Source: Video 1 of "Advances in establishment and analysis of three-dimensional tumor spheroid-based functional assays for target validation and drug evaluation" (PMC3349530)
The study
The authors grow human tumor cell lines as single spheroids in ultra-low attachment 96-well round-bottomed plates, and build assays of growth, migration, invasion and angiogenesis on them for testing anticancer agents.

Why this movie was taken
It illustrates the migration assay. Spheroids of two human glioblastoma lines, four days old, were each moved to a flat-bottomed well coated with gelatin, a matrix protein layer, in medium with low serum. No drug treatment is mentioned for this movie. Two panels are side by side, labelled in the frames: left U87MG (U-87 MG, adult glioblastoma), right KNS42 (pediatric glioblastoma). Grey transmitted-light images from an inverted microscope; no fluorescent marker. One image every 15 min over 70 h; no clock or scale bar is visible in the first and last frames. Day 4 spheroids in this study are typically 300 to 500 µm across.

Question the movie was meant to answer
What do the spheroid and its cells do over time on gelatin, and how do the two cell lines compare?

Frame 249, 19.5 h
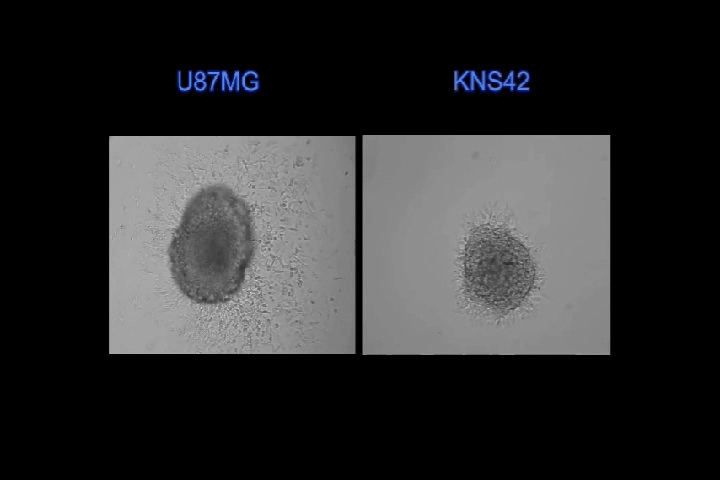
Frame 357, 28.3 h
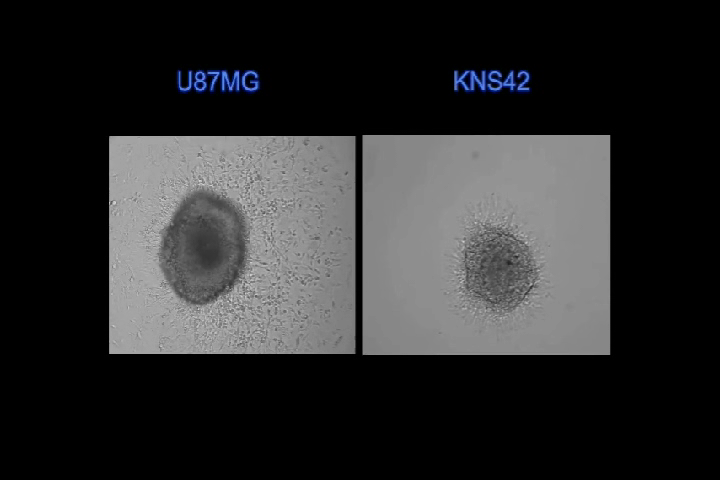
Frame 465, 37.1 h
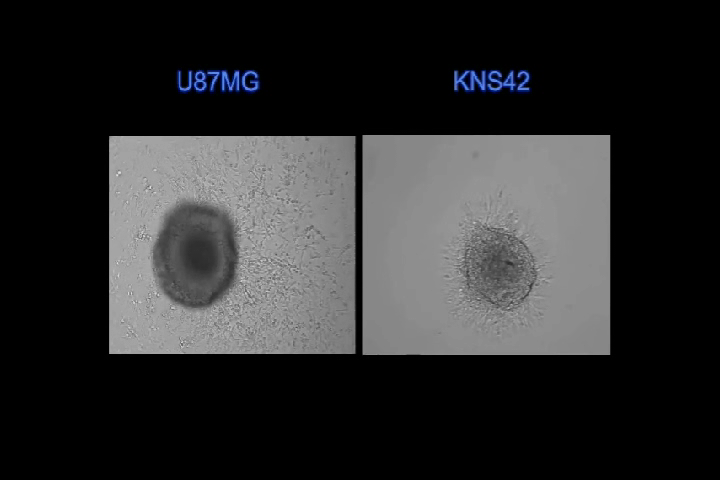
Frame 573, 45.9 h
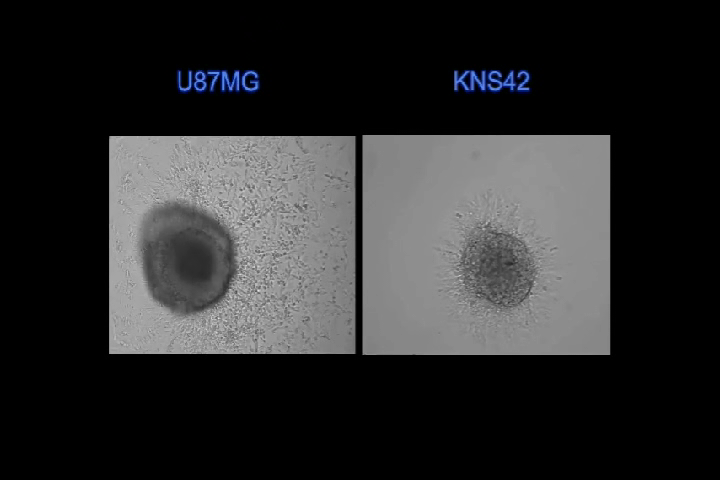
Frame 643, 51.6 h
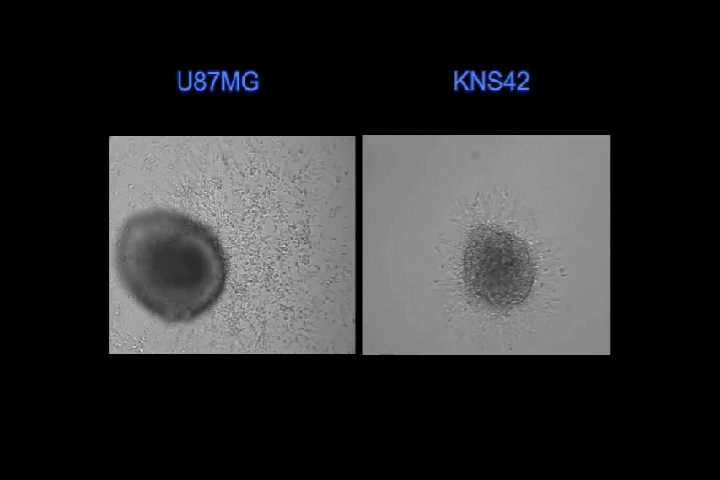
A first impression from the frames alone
The whole U-87 MG spheroid translocates toward the side with fewer migrated cells. Seen: from about 15 h the ball moves slowly, then fast at about 44-58 h, and partly leaves the field, while migrated cells beside its trailing flank show no matching shift. It moves away from the crowded outgrowth, not toward it. Known: cell clusters can be driven by imbalance in traction between opposite edges. Inference: cells on the sparse side may be flatter and pull harder, while crowded cells on the other side lose grip or push; a crowd repelling its own source would be an unusual way for a tumour mass to move. Tilt of the well, flow or passive rolling after partial detachment could do the same.

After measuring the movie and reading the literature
A tumour ball creeps across its dish
While single cells crawled out of it, the one filmed ball of U-87 MG glioblastoma cells itself slid about 0.3 mm across a gelatin-coated dish, away from the side where more dispersed cells were detected; with one ball, nothing shows that the crowd caused it.

First, what is missing: there is one U-87 MG spheroid on gelatin on film, and no test of cause can be run on it. It moved (1 of 1); the KNS42 spheroid did not (0 of 1).

A spheroid on gelatin is meant to be the fixed source from which cells disperse. Here the source itself moves. For about 12 h its right edge stays put while cells stream out. Then it retreats leftward, by 49 pixels or about 300 µm at 70 h, more than half the starting diameter (scale from Additional file 3). Speed is 4-5 µm/h, about 9 between 43 and 55 h, then 4.

The movement is real. A speck in the well stays within a pixel, dispersed cells on the right move outward on balance, and KNS42 stays in place. Growth cannot make a trailing edge retreat. From 14 to 42 h, patches across the interior move at broadly similar speed, so this is mostly translation; small readings at 2-12 h mean the onset is not perfectly sharp. The 44-58 h phase is mixed: the left rim moves over twice as fast as the rest and the ball widens, so part of it is a bulge or lean.

The link to crowding is only partly borne out. More cells are detected on the right from 5 h, before the right edge moves. But sharper stills show that the left flank is not empty: it carries pale, elongated, outward-pointing cells that the compressed movie hides. The field also darkens to the right from the start, suggesting a nearby well edge or meniscus that could bias both outgrowth and drift (compare Figure 7c).

The best reading is a tug-of-war between rims, the left winning (about 45%). It is inference. My alignment measure favoured the left clearly in only 2 of 7 time windows and reversed at 33-40 h. Push or repulsion by the crowd is unlikely, since those cells are dispersed and moving away.

The paper pictures the displacement in Additional file 3 without remark; the text and Methods I read treat the cell front. Stills of other U-87 MG spheroids show no obvious large shift. Theory predicts that cell clusters move when edge tractions differ (PMC8786814), and I recall, unopened, a report of self-migrating aggregates. This is probably a new instance of known aggregate motility. Practically, a front-area assay assumes a stationary source, and in this well it was not.

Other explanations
1. Well-position cue, about 25%: the right of the field is darker from t0, consistent with a nearby well edge or meniscus (Figure 7c shows such shading). Tilt, curved floor, uneven gelatin or meniscus could bias both density and drift. For: asymmetry and drift share one axis with the shading. Against: right edge still for 12 h; KNS42 still, but in another well, so weak. Cannot be tested here.
2. Passive roll or tip after partial detachment, about 20%: for, left rim faster than the rest at 43-51 h, widening, some left blur. Against: near-uniform interior motion at 14-42 h. Probably contributes to the fast phase only.
3. Crowd on the right pushing or repelling the ball, about 7%: for, motion is away from it. Against: right-flank cells are dispersed and on balance moving outward.
4. Stage drift, splice or pure growth, about 3%: fixed speck, counter-moving cells, retreating trailing edge. Growth alone would push the right edge outward.

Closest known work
Nearest opened: PMC8786814, theory of cohesive cell monolayers that move as a whole when traction differs between opposite edges on a stiffness gradient. Same: net cluster motion from edge traction imbalance. Differs: 2D theory with an imposed gradient; it defers 3D aggregates. Left as new: one filmed instance of whole-body movement of a glioblastoma spheroid while it sheds single cells, on nominally uniform gelatin; no mechanism.
PMC12442610 (opened): carcinoma spheroids spread on fibronectin by active wetting; no whole-body translation in passages matched.
PMC5691206 (opened): aggregates spread as a monolayer on fibronectin; no translation in passages matched.
PMC13248798 (opened): cells and microgels revolve into spheroids; assembly, not migration.
PMC5578429 (not opened, abstract): melanoma cells disperse in self-made gradients; single cells.
Recalled, not tested: work on spontaneously migrating aggregates ('running spheroids', Beaune and colleagues, about 2018); searches 10, 26 and 36 did not return it and a guessed id was an unrelated paper. If as I recall, it is the direct precedent.

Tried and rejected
Stage drift: speck, KNS42 and background cells argue against it. Pure growth: trailing edge retreats 49 px. Pure rolling: near-uniform interior motion at 14-42 h. Block phase correlation: upper-left block -2 px and lower-left -6 px in total, possibly because weak texture and compression pin it, and lower-right block erratic (+48.7 px with jumps up to 11 px); only the right block is used, and its +26 px is approximate. Texture fronts: limited by the field edge on the left after about 14 h and by contrast, used only early. Orientation asymmetry: unstable, reverses at 33-40 h. Edge sharpness: not monotonic. Other movies do not test the point. Repeated frames exist (about 316 changed images among 435 decoded), but the kymograph shows no splice in the trend.

